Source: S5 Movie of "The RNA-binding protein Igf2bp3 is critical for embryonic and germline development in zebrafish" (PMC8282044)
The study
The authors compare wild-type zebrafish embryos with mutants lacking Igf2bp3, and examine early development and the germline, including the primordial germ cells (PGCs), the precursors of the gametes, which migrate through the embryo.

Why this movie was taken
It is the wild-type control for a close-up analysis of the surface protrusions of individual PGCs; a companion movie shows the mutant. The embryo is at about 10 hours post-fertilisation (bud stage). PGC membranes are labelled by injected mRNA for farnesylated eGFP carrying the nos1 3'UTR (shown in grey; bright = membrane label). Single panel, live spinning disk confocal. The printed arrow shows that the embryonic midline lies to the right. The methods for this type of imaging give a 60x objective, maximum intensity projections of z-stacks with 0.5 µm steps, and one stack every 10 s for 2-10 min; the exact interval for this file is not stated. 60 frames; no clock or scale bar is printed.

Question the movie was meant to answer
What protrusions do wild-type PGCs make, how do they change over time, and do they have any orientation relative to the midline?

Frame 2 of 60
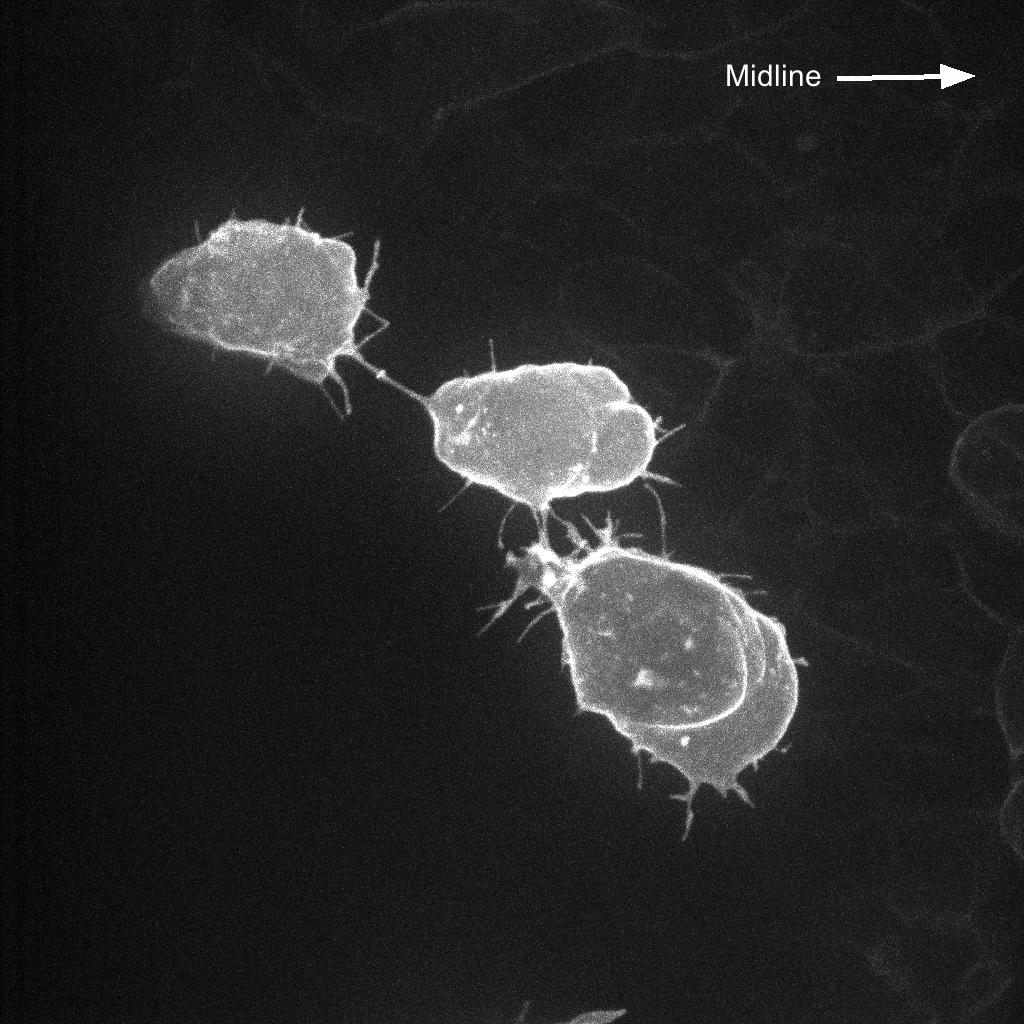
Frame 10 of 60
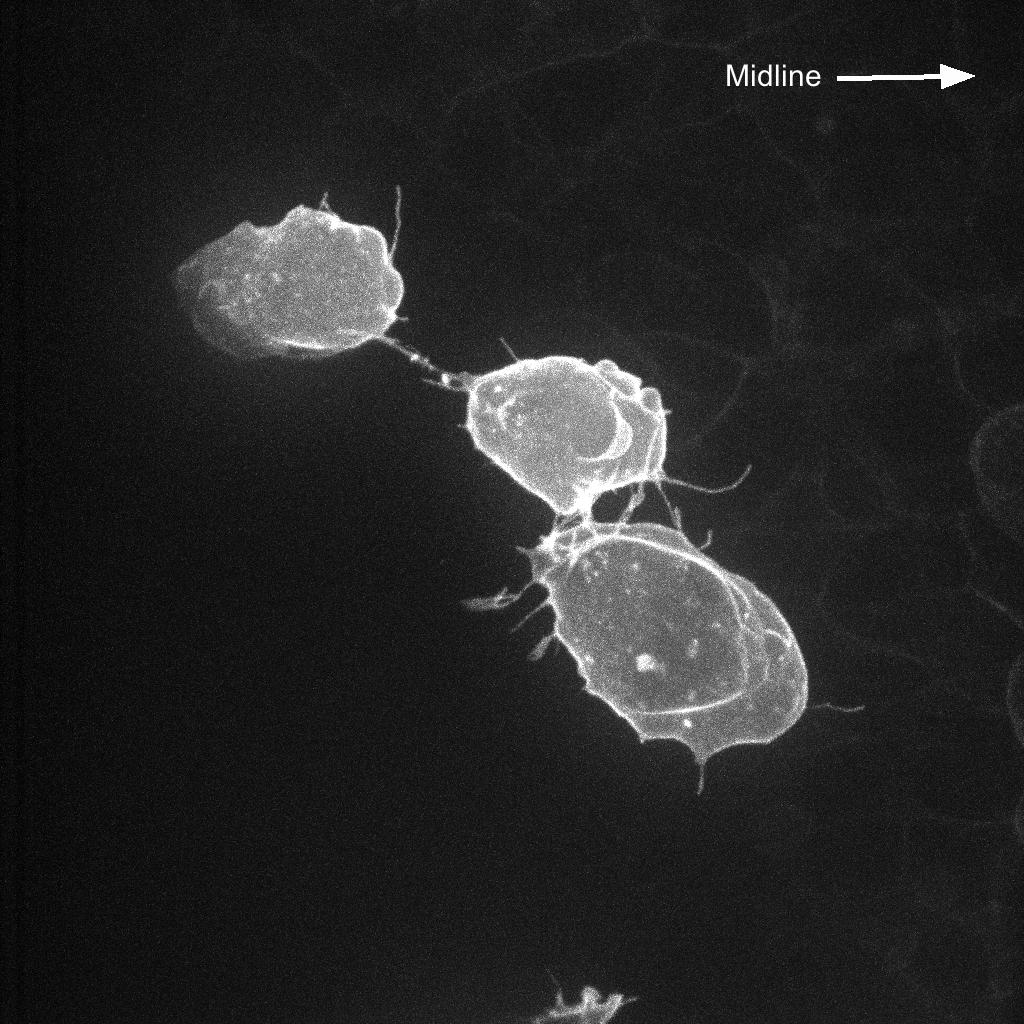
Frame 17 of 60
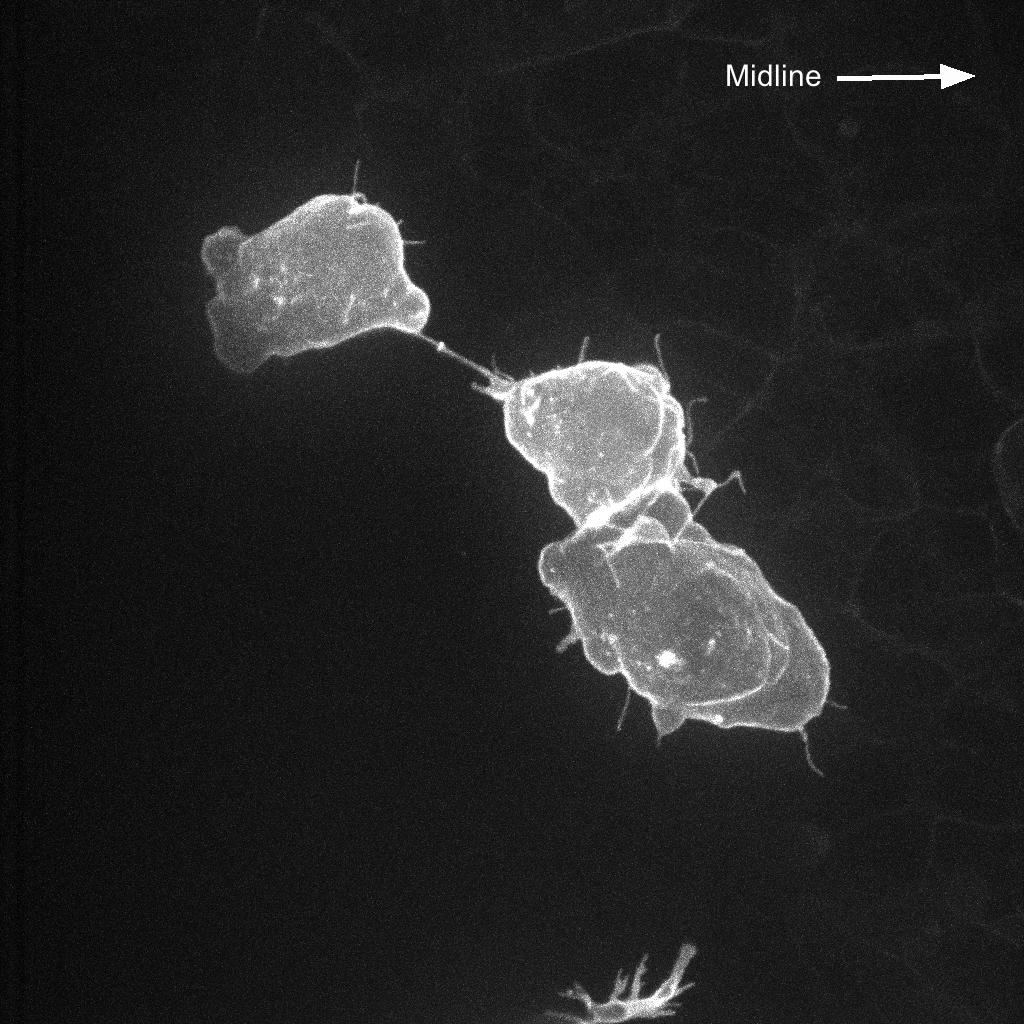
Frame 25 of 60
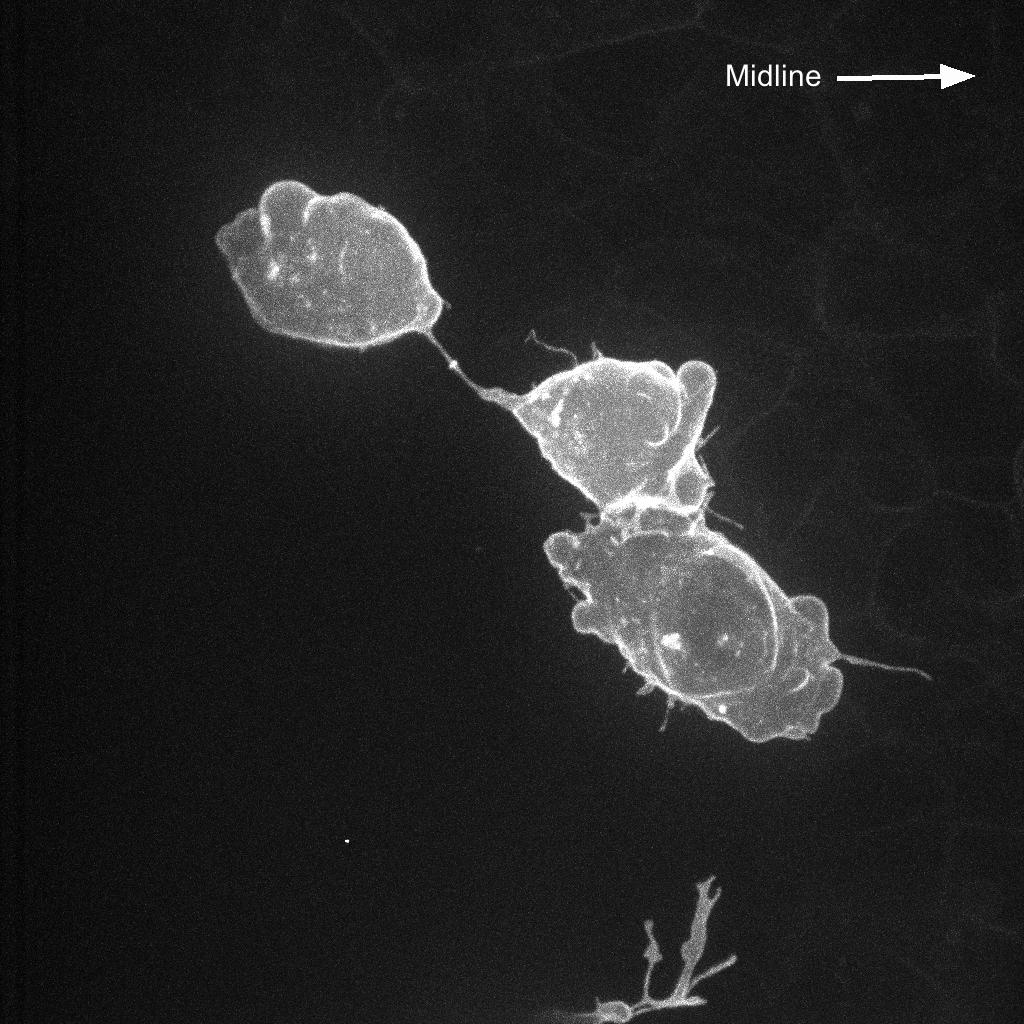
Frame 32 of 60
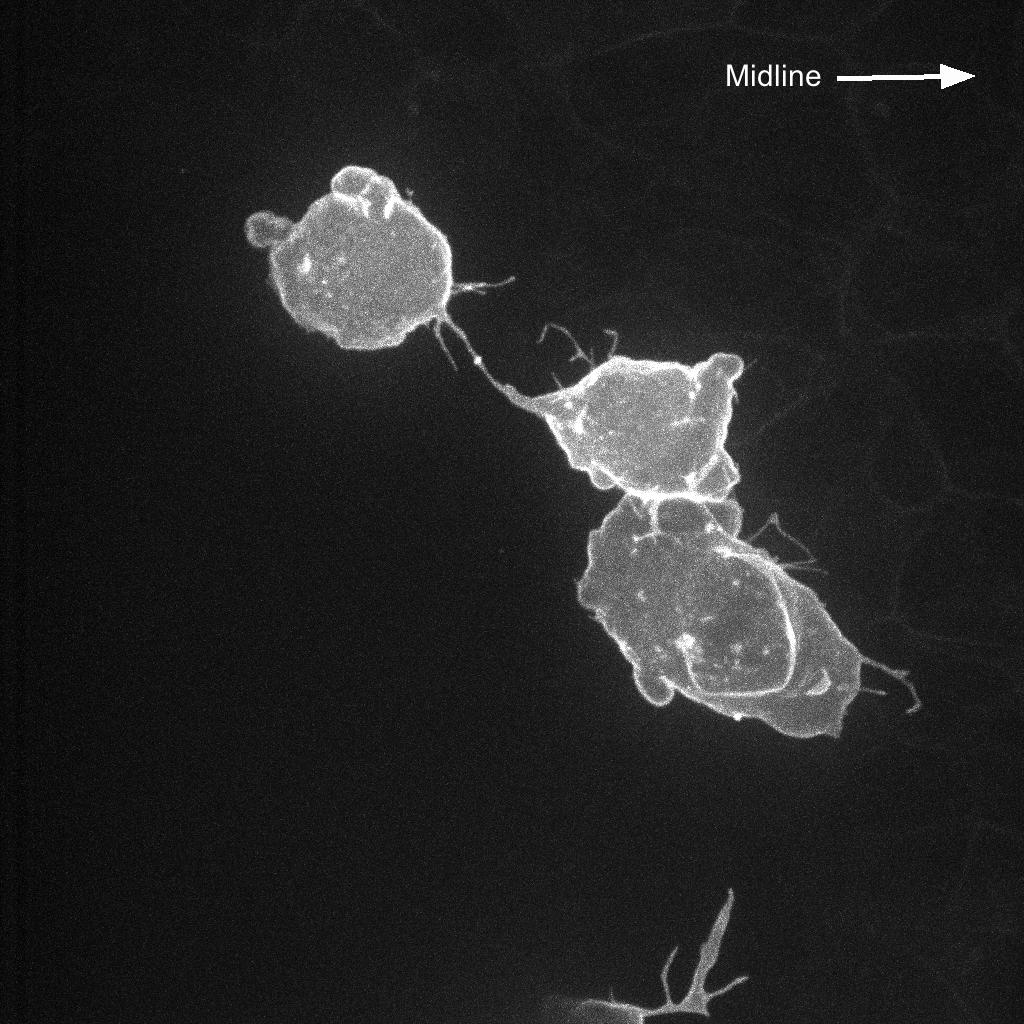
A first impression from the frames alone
A single-beaded membrane thread joins two PGCs for the whole movie and survives stretching. Seen: one bright bead sits on a thin thread in essentially every clear frame, while the gap widens, the thread curves and straightens, and blebs and filopodia turn over at both ends. PGCs are usually described as migrating individually. Inference: a late cytokinetic bridge with a midbody is the leading reading; a retraction fibre or a stable contact of two filopodia is possible. If a bridge, two PGCs remain linked while making migratory protrusions, and the link could tether them or allow exchange of material. The bead alone does not prove a midbody.

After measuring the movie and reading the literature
Migrating fish germ cells linked by beaded thread
In one wild-type fish embryo, two future egg or sperm cells stay joined throughout the movie by a thin membrane thread with one fixed bright bead, which looks like a leftover link from a cell division, although no division was seen.

No division is seen in this movie, and no midbody or continuity marker was used. The origin of the thread is therefore inferred, not shown.

In a bud-stage wild-type zebrafish embryo three primordial germ cells (PGCs) lie in a row. One of the two neighbouring pairs, the outlying and central cells, is joined by a single thin membrane thread carrying one bright bead, from the first frame to the last. Tracing the thread finds one bead in 57 of 59 clear frames and no gap. The thread lengthens by about half, from 72 to 107 pixels, without breaking, and the bead stays at about 40% of the way along.

What favours a bridge left from division is the combination: one bead at a fixed point, conical extensions from both cells, and bulges entering from both sides that are not seen to pass the bead. Persistence helps less than it first seemed. At the 10 s interval of the Methods the thread lasts about twice as long as any wild-type filopodium in Fig 6B, but a hooked filopodium on the central cell also lasts from at least frame 35 to 60. The thread's integrated brightness overlaps that of this filopodium. A stable contact of filopodia is therefore the main rival, at about 20%.

The companion mutant movie shows one more pair, of about six PGCs, joined by a similar beaded thread until the cells press together near frame 30. This was seen by eye; automatic measurement failed. Two pairs do not give a frequency.

Tissue around the wild-type cells moves right by about 110 pixels, which is most of the displacement of the cells and bead. The movie shows two linked cells making protrusions and drawing slightly apart. It does not show a tether affecting migration, and exchange of material is untested.

The source paper uses the movie only for filopodium direction, and the passages read mention no thread; Figs 6 and 7 show none. The nearest known result is in somatic epiblast cells of the same fish, whose daughters stay joined for hours by membrane bridges, shown by watching divisions and by photoconversion. PGCs divide about three times while migrating, and ovarian germ cells later keep bridges. A mouse study of germ cell motility against bridges could not be opened. What remains new is the same kind of thread between migrating PGCs, in two pairs.

Verdict: the observation is solid, the bridge reading about 70%, its function unknown. Following a pair from division with a midbody marker would settle it.

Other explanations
(1) Stable contact of two filopodia, or of one filopodium with a cell, bead at the contact: about 20%. For: many filopodia touch between the central and lower PGCs; a hooked filopodium on the central cell lasts at least frames 35-60; integrated brightness overlaps it. Against: contacts between the central and lower PGCs rearrange within about 15 frames (by eye, not tracked); a fixed bead fed from conical bases on both sides is less expected.
(2) Retraction fibre or tether pulled from a former broad contact: about 7%. For: the cells draw apart and the thread lengthens. Against: it does not explain one stable bead; its formation is not seen.
(3) Nanotube formed de novo: about 2%. Cannot be told from a bridge by membrane label without its origin.
(4) Projection overlap or imaging artefact: about 1%. Against: 59 consecutive clear frames, moves with the cells.
Drift: most displacement of cells and bead is shared with tissue, so dragging by migration is not shown; lengthening is relative and survives drift.

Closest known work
Nearest, opened: PMC3102083 (Intercellular Bridges in Vertebrate Gastrulation). Same: zebrafish, overlapping stage (bridges seen at tailbud to 10-13 somites), membrane threads up to 1 um left by daughters of a division, lasting hours, continuity shown by photoconversion. Differs: epiblast somatic cells, average 215 um, none in hypoblast, no PGCs in the passages read. What is left as new: the same kind of thread between migrating PGCs, in 2 pairs, without proof of origin.
PMC8260996 (opened): PGCs divide about 3 times during migration; no lasting bridge in the passages read.
PMC10323243 (opened): zebrafish oogonia keep cytoplasmic bridges with stabilised midbodies; later stage, not migrating.
PMC9669650 (opened): review; the C. elegans PGC pair keeps a stable bridge.
PMC6997949 (opened): review separating nanotubes, cytonemes and bridges.
PMC12967139 (opened): cites Levy et al 2024 (PMC11652221, not available to open), titled as a tug-of-war between germ cell motility and intercellular bridges in mouse; contents not checked, and it may narrow the novelty.
PMC8077517 (zebrafish dazl and cystogenesis) was not available to open.
PMC8034978 (abstract only): zebrafish surface epithelium, bridges cleaved or torn. PMC10110502, PMC4397908, PMC7588466 (search openings only): PGC protrusions; no bridges mentioned there.

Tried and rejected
Artefact: rejected (moves with cells, frames distinct). Drift: most rightward motion is shared with tissue, so a claim that one cell tows the other is dropped. The first path-length script let the thread ends vary with the body masks and was replaced by a thin-segment measure. Automatic tracking of the mutant thread failed; only the visual result is used. The free-filopodium control rests on two rough spots of one filopodium and its integrated brightness overlaps the thread, so a thicker-than-filopodium argument is dropped. Persistence alone as proof is dropped because a hooked filopodium also lasts many frames. Searches for bridges between migrating zebrafish PGCs found none, limited to open papers' titles and abstracts.

